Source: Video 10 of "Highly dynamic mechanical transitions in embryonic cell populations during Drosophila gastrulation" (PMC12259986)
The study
The authors use line-scan Brillouin microscopy to map the Brillouin shift, a proxy for the longitudinal modulus (a measure of stiffness at GHz frequencies), in cells of living Drosophila embryos, and test which cell components influence it.

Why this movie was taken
It tests the role of microtubules around ventral furrow formation. Both embryos had their outer wax layer permeabilised. Left: control in PBS. Right: Colcemid (1 mg/ml in PBS), which depolymerises microtubules, given from mid-to-late cellularisation. Top: cell membranes (Gap43-mCherry, inverted grayscale, so dark is signal). Bottom: Brillouin shift map of the same view, in GHz, brighter/yellower is higher; the two colour scales differ slightly (4.98-5.24 left, 4.98-5.26 right). Views are cross-sections, with the ventral side probably up. Yellow shading on the membrane panels marks the region quantified (six central mesodermal cell rows). Printed clock -6 to 28 min, 18 frames, about 2 min apart; time zero is probably the onset of gastrulation. Scale bar probably 50 µm, as in the matching figure.

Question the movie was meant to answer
Does removing microtubules affect the shape and Brillouin shift of the mesodermal cells over time, and if so how?

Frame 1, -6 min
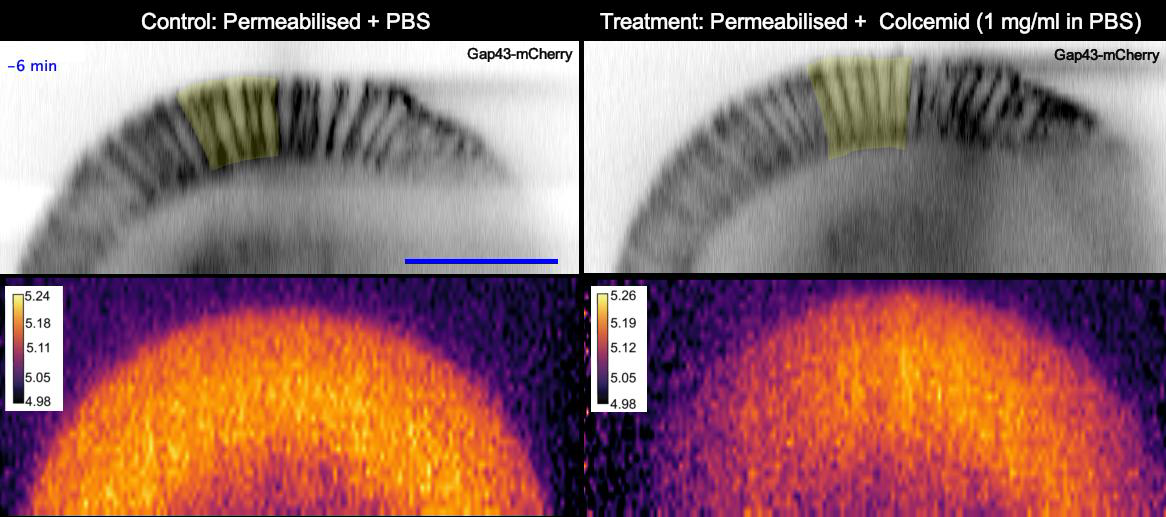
The ventral blastoderm is still a smooth, single-layered epithelium near the end of cellularisation, when membranes growing inward between the syncytial nuclei finish enclosing tall cells above the yolk. Gap43-mCherry outlines columnar cells, with no furrow and no clear apical narrowing in the shaded mesodermal rows of either embryo.

From other work, Twist and Snail then direct these cells to build apical actomyosin, which constricts their apices. The cells lengthen, then shorten and widen basally as the sheet folds inward. Microtubules run along the apical-basal axis and form a basket around each nucleus. They may support the cell's length, help organise apical contractility, or contribute directly to the compressibility that Brillouin shift reports. Depolymerising them with Colcemid tests whether shape change and shift depend on them.

At this baseline, the control's shift is modest apically and highest in a band spanning the basal part of the cells and probably the cytoplasm just beneath, falling off deeper in the yolk. The Colcemid embryo has a broadly similar but patchier pattern, strongest near the mesoderm and weaker on one flank, perhaps because of poorer signal there. The drug has already been added, but its cells remain tall and ordered, so microtubule loss, if already effective, has not disrupted the epithelium.

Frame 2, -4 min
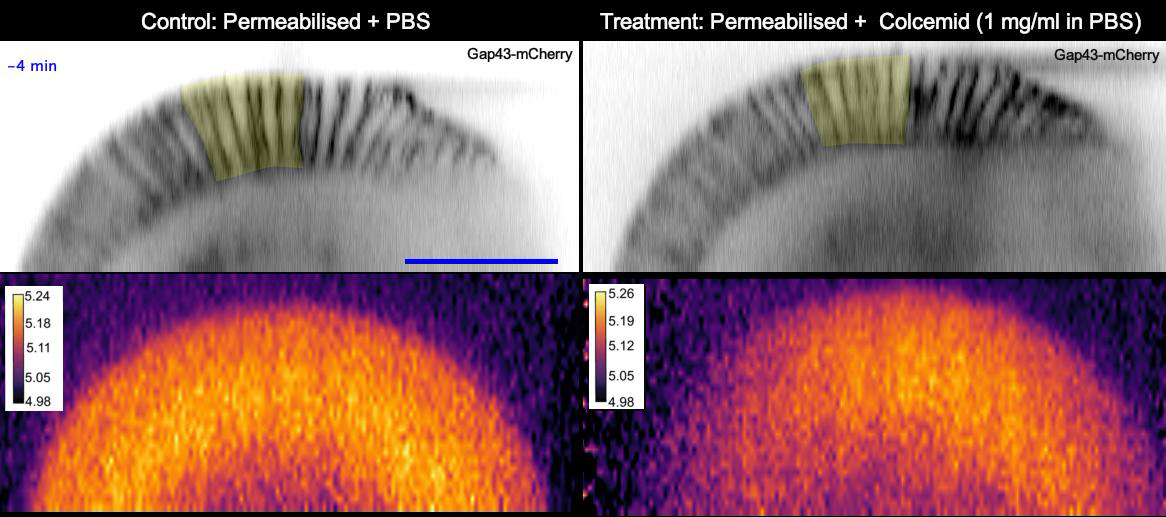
The control embryo is still cellularising. Its mesodermal cells lengthened by roughly 15-20% in two minutes as their Gap43-marked lateral membranes advanced toward the yolk, while the outer surface barely moved. This looks like inward membrane growth rather than contraction, because cell spacing is unchanged and no furrow has formed; the shaded region is about a quarter wider only because its outline now takes in neighbouring cells. The pace probably fits the fast late phase of cellularisation, when vesicles delivered along microtubules supply new membrane.

The Colcemid cells did not lengthen and may be slightly shorter. If microtubules are already depolymerised, impaired membrane delivery or loss of axial support could explain this. However, these cells began taller than the controls, so they may simply be nearer the end of cellularisation, and one interval cannot separate the two.

The Brillouin shift shows no clear change: the control keeps its high band around the basal cells, and the Colcemid map stays patchy, its central peak slightly more diffuse but within noise. Any height difference therefore has no matching stiffness change yet.

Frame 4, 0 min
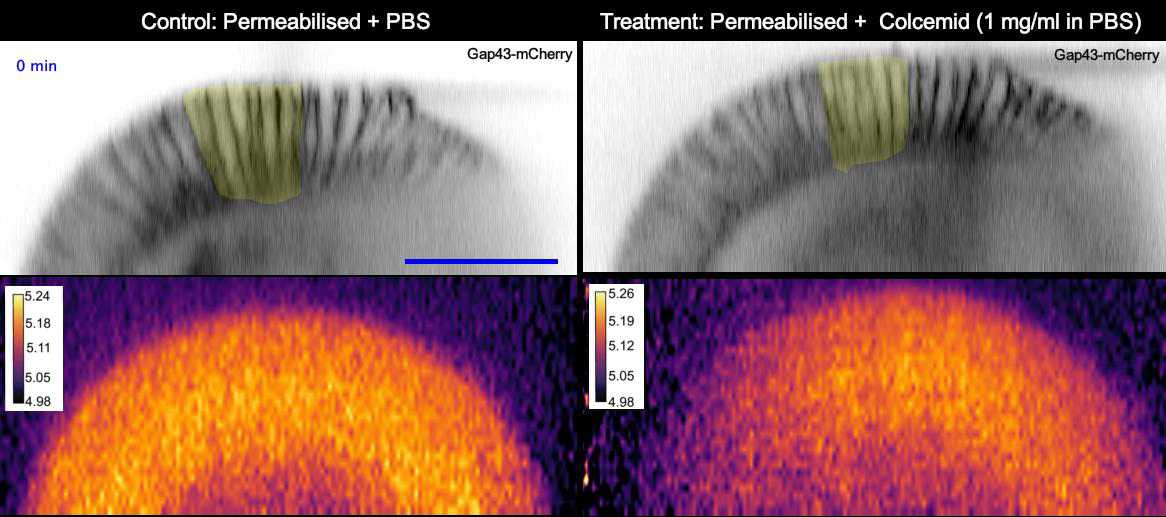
Both mesodermal sheets are now lengthening toward the yolk. In the control, the Gap43-marked lateral membranes advanced steadily, adding roughly another fifth to cell height with almost no change in apical width. This fits the end of cellularisation better than furrowing, although the flatter ventral surface may be a first sign of apical tension.

The Colcemid cells, static earlier, have also lengthened by about a fifth, with most of the gain in the last two minutes. That weakens the earlier suggestion that microtubule loss blocks elongation: delivery may persist with residual microtubules, or the cells may be stretching at constant volume. Their shaded rows narrowed by about 15% apically and somewhat less basally. Early apical constriction could contribute, but the abrupt shift of one boundary could equally be redrawing of the region.

Neither sheet has indented. The Brillouin pattern is unchanged within noise in both, so lengthening has not yet brought a resolvable rise in shift.

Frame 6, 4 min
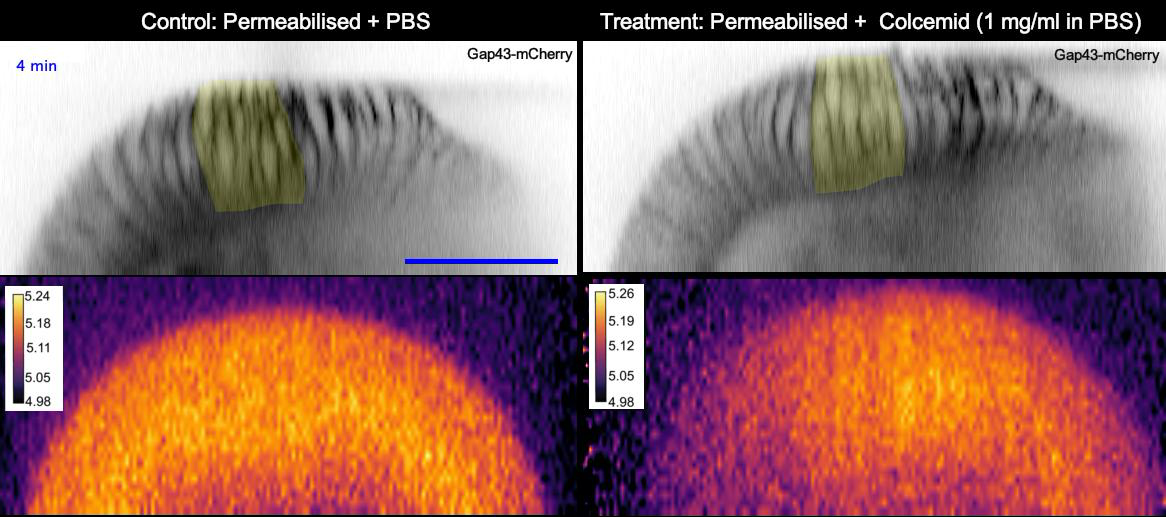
The control mesoderm has begun apical constriction, and the Colcemid embryo shows a weaker version. In the control, the shaded apices narrowed steadily by about a third while the bases widened slightly, reversing the wedge shape. The cells then lengthened by about a tenth, roughly what conserving volume would require. Apical actomyosin probably drives this, pushing cytoplasm basally. Pale mid-depth bulges fit nuclei being displaced basally, and neighbouring cells tilt as if pulled toward the midline.

The Colcemid apices narrowed only about 10%, yet the bases widened by roughly a quarter and the cells lengthened by a similar amount, mostly in the last two minutes. Narrowing alone cannot explain that gain; continued membrane growth or retracing may contribute. Early shape change therefore appears to survive the drug, though residual microtubules are possible.

Neither surface has indented. Brillouin shift now looks higher across the central control tissue and in a patch near the Colcemid mesoderm, perhaps the start of a rise, but it needs to persist above noise.

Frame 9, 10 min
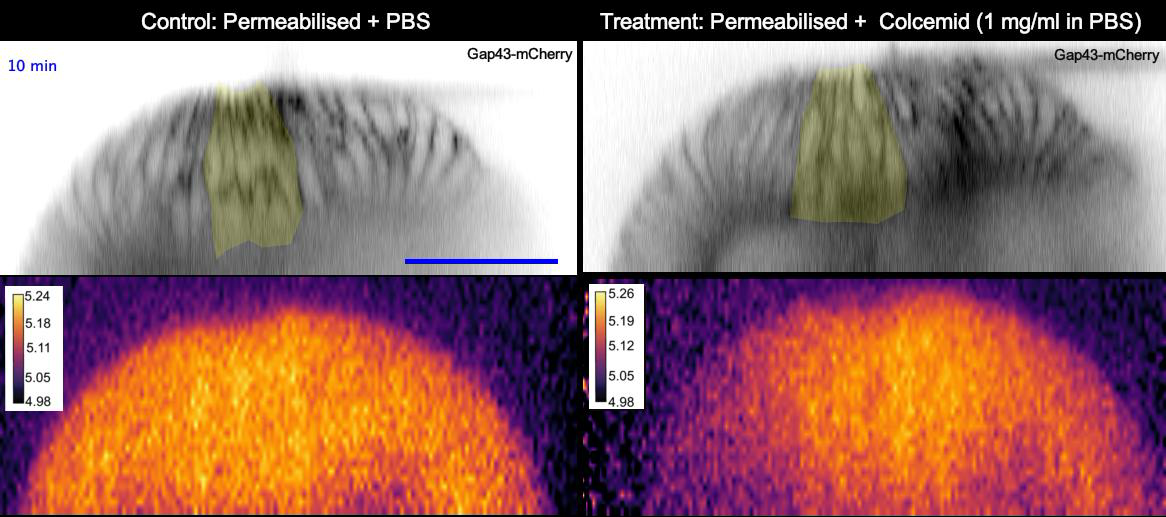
Both mesoderms are now well into apical constriction, and the first shallow furrow is forming. In the control, the shaded apices narrowed by about another third and a small dip appeared between their edges at 10 min. Cell height barely changed until 8 min, then rose by about a fifth. Pale, swollen lower portions suggest that contracting apices are pushing cytoplasm and nuclei basally. Because the shaded area also grew, some of that late gain may come from cell bases being traced deeper or from flow into the plane.

The Colcemid cells keep pace: their apices narrowed by about a quarter, mainly before 8 min, their bases widened by about a quarter and they lengthened by some 15%. A broad dip also appears in their Brillouin outline. In other work, microtubules are not needed to activate myosin or to start apical constriction (PMC7054018), so constriction under the drug probably reflects intact actomyosin, though residual microtubules remain possible.

The Brillouin shift within the shaded mesoderm has risen by a similar small amount in both embryos, just under 0.01 GHz. The control's rise spans the cells' depth. The brightest Colcemid band has kept one place at the edge of the mesoderm, where a faint streak already lay before gastrulation and close to a fixed stray-light streak, so its link to these cells is less secure.

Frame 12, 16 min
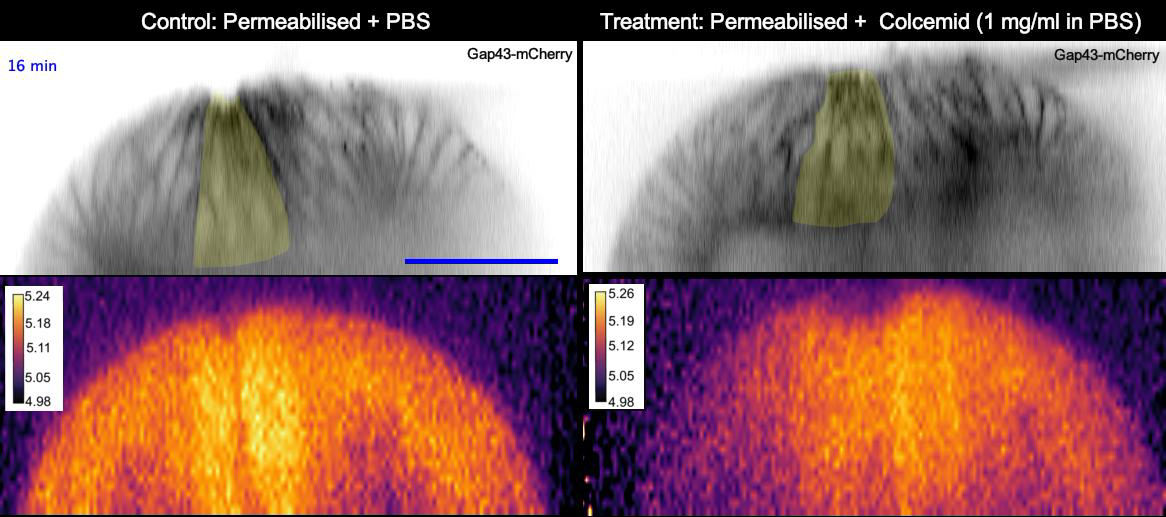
The control mesoderm now moves from constriction into invagination. Its apices narrowed by about half, mostly between 12 and 14 min, and sank a few micrometres into a clear furrow while cell height barely changed. The cells are now basally heavy wedges, with neighbours leaning toward the midline, as expected if apical actomyosin tension is bending the sheet.

The Colcemid mesoderm keeps bending but stops constricting well. Its dip deepens steadily, by about 3 µm in the Brillouin outline, yet it is broad and open because the apices narrowed little overall and the base is somewhat narrower. Constriction, more than early bending, has fallen behind. In other work, microtubules help reconnect contractile actomyosin to the junctions (PMC7054018), so weak force transmission is one explanation, though staging or imperfect tracing could contribute.

The control's Brillouin shift climbs sharply between 14 and 16 min in two columns flanking the furrow, after most of the apical narrowing. The thin low line between them could be optical distortion beneath the cleft. The Colcemid map shows no comparable rise: its mesodermal average is flat or slightly lower. This is the clearest difference so far, but its weaker constriction prevents separating a direct microtubule contribution from altered shape change.

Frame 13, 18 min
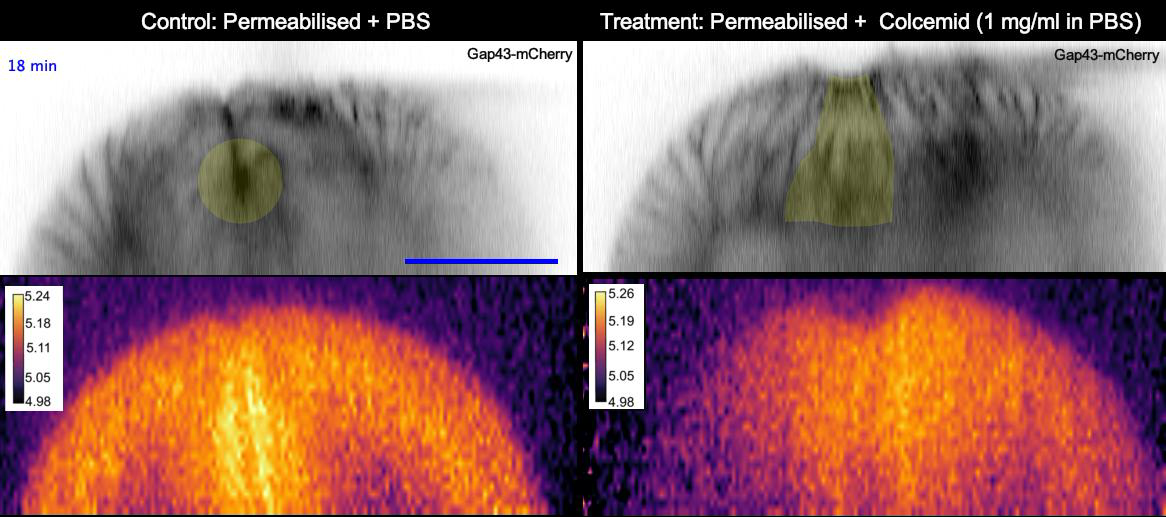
The control mesoderm has snapped inward, completing the fast phase of invagination within two minutes. The open furrow is now a small surface notch leading into a dense Gap43 line, probably the apposed apical membranes. The shaded mesoderm lies about 15-20 µm deep as a rounded mass roughly half its former height, and flanking cells have closed over it. In other work, shortening of the constricted cells helps drive this step, with lateral tension and pushing from the flanks probably contributing. The circular outline is too schematic to measure individual cells.

The control's high Brillouin shift moves with the tissue and stays at its maximum: the bright columns draw together toward the midline and fade near the surface, while their brightest parts grow and the average inside the outlined mass reaches about 5.20 GHz. The rise thus accompanies internalisation itself, not only the open furrow. It also extends below the circle, perhaps through basal cell parts left outside the outline or optical effects of the furrow.

The Colcemid mesoderm has only deepened its dip slightly, remaining tall and wedge-shaped with a broader base. Its shift shows no clear rise. Constriction thus persists, but the transition to rapid folding is delayed or blocked.

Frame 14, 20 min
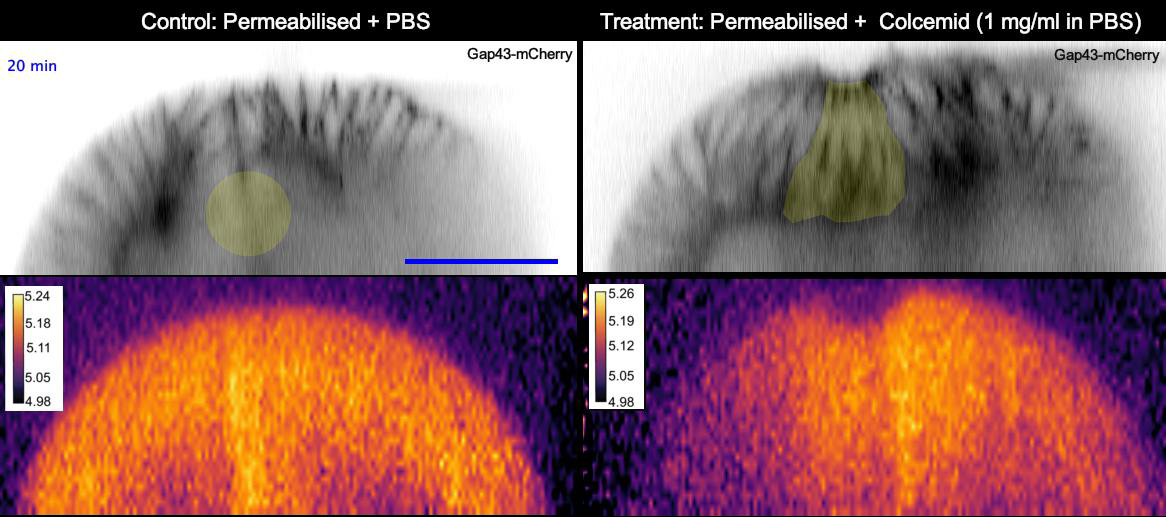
The control mesoderm has finished closing its furrow and sunk further, with its outlined mass about 10 µm deeper than two minutes ago. The surface notch has gone, and flanking cells now meet over the midline along a thin Gap43 seam. Their pale, elongated profiles suggest stretching or rearrangement to cover the gap. The mesoderm's own membranes are barely resolved at this depth, and the circle keeps its size, so cell shortening cannot be measured.

The control's paired columns of high Brillouin shift have collapsed into one narrower, dimmer midline band. The rise thus looks transient, peaking around rapid folding, although depth-related signal loss may contribute. Loss of the dark centre as the cleft closes supports its being optical distortion.

The Colcemid furrow deepens by another micrometre or two and is now an open cup lined by dense Gap43 apices. These stay narrow while the base widens by about a tenth and cell height changes little. The narrow band of higher shift beside one edge of its mesoderm stands out more only because the tissue around it dims; the band itself has hardly brightened since about 8 min and has not moved as the furrow deepened. It is therefore not a late version of the control's rise, and stray light or the furrow's edge may help produce it.

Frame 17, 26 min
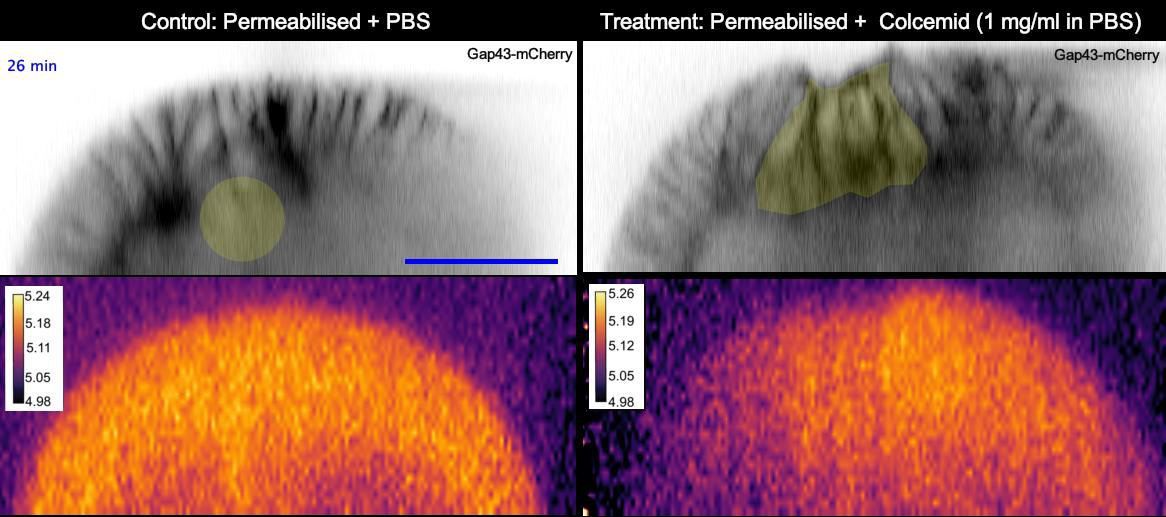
The control has settled after folding. Its mesoderm stays internal, moving only slightly, and the Gap43-marked surface cells remain joined above it. The midline band of high Brillouin shift fades by 22 min and is largely diffuse by 26 min, supporting a transient rise tied to folding, although depth still limits the signal. Dense Gap43 patches above and beside the mesoderm probably reflect crowded or tilted membranes.

The Colcemid furrow reaches its greatest depth at about 22 min, roughly 11 µm in the Brillouin outline, is still an open cup at 24 min, and loses more than half of that depth by 26 min without internalising. Its mesoderm loses its narrow apical outline and spreads basally while shortening by about a sixth, suggesting apical tension is relaxing or being pulled out by the flanks. The outlined area also grows by more than a third, so tracing or out-of-plane flow contributes.

The Colcemid band of higher shift stays at the same place through 24 min, with a fainter second column opposite at 22 min, then drops abruptly as the furrow opens out. Its loss with the cup suggests furrow-edge optics or a small tissue response, but not a delayed copy of the control's rise. Rapid folding, more than early constriction, appears microtubule-sensitive.

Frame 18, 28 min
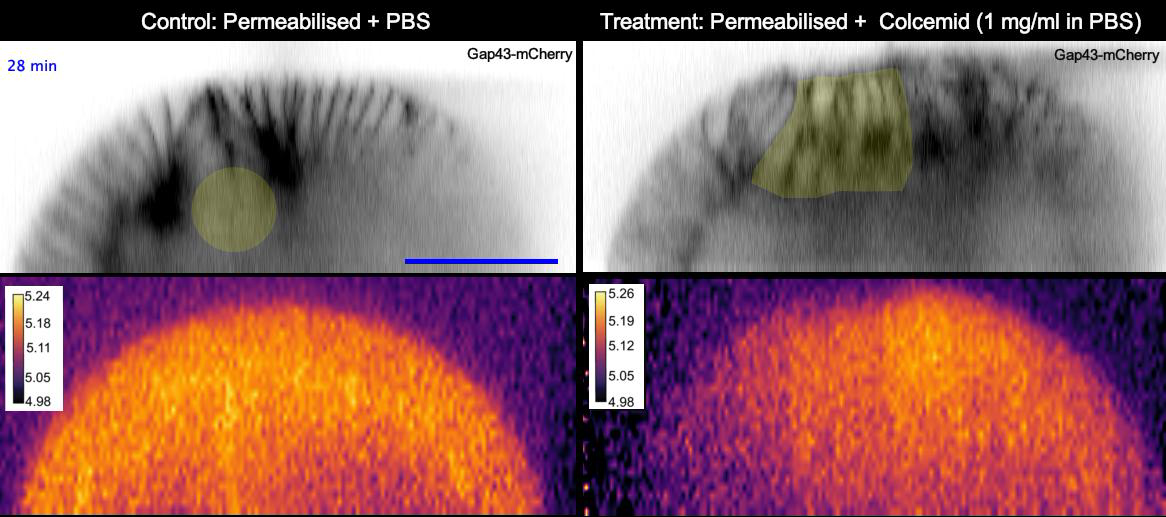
The Colcemid mesoderm is now unfolding, which favours failed invagination over mere delay. Its shallow cup flattens as the shaded apices spread by about a quarter and the base stays broad, leaving tall cells still at the surface with pale, swollen upper ends. Apical actomyosin could therefore start the bend, but the tissue could not hold or complete it. Microtubule loss may weaken force transmission or cell shortening, although drug side effects remain possible. A pale, rounded cell beside the mesoderm might be entering mitosis, but nothing here marks division.

The control mesoderm remains internal; its circle rises only about 4 µm, probably settling or redrawing. Surface cells above form a continuous, more orderly epithelium, and dense Gap43 patches now flank the mesoderm at similar depths, perhaps where tilted cell bases converge.

Brillouin shift stays diffuse in the control, while the Colcemid embryo keeps a broad high patch largely beside its mesoderm. Across this single pair, the strongest rise accompanied rapid folding, so a direct microtubule contribution cannot be separated from the lost shape change.

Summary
The ventral mesoderm turns from a flat epithelium into an internal cell mass, probably driven by apical actomyosin constriction with cell lengthening and later shortening. From -6 to 0 min, Gap43-marked cells lengthened toward the yolk in both embryos, consistent with late cellularisation. In the control, apices narrowed from 2 min, a shallow dip formed by 10 min and a clear furrow by 16 min. The mesoderm internalised by 18 min and the surface sealed by 20 min.

Its Brillouin shift rose modestly during constriction, jumped between 14 and 16 min in two columns beside the furrow, stayed at its maximum through internalisation at 18 min, shrank to a midline band at 20 min and was mostly diffuse by 26-28 min. The rise was therefore transient and tracked folding.

The Colcemid cells lengthened and began constricting, then constricted little after 10 min. Their broad furrow deepened slowly to an open cup, deepest at about 22 min, then flattened by 28 min with the mesoderm still at the surface. Their mesodermal shift rose slightly during early constriction, levelled off by about 12 min and then declined, without the control's peak.

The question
Partly answered. Colcemid clearly accompanied altered shape: at 16 min the mesoderm had a broad dip with wider apices, at 20 min it was still a tall wedge while the control was internal, and at 28 min its apices had re-widened. Early lengthening and constriction survived, as expected if microtubules are not needed to activate myosin or start constriction (PMC7054018).

The shift appears reduced rather than delayed: the shaded mesoderm averaged at most about 5.17 GHz, against about 5.20 GHz in the control at 18 min. The brightest Colcemid band kept one position at the mesoderm's edge from 2 to 24 min, near a stray-light streak, and a faint streak was already there at -6 min, so some of it may be optical. With one embryo per condition, slightly different scales, no microtubule marker and failed folding, the movie cannot show that microtubules directly set the shift.

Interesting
1. The Colcemid furrow regressed (after 22 min). In other work, a mesoderm that loses actomyosin contractility before a transitional stage relaxes, whereas after it folding continues (PMC8896829); this embryo may never have passed that point, perhaps because microtubule loss weakened actomyosin-junction coupling or cell shortening. Regression is clear here, its cause unknown. Imaging myosin and E-cadherin, with local microtubule severing in the mesoderm alone, would separate these from drug side effects.

2. The control's strongest rise followed most apical narrowing and spanned the cells' depth. This could reflect reorganised microtubules or cytoplasmic crowding rather than apical actomyosin alone. Confidence is moderate, because furrow optics may contribute, although the deep Colcemid cup produced no such rise. Microtubule imaging, refractive-index mapping and scans from other angles would test it; depolymerising microtubules acutely at 16 min would separate shift from shape.

3. Dense Gap43 patches flanking the control mesoderm at 28 min have no matching Brillouin peaks, so membrane crowding alone probably does not raise the shift. Confidence is low to moderate, given depth and resolution. Higher-resolution imaging of membranes and nuclei could identify the patches, followed by measuring shift within them across several embryos.

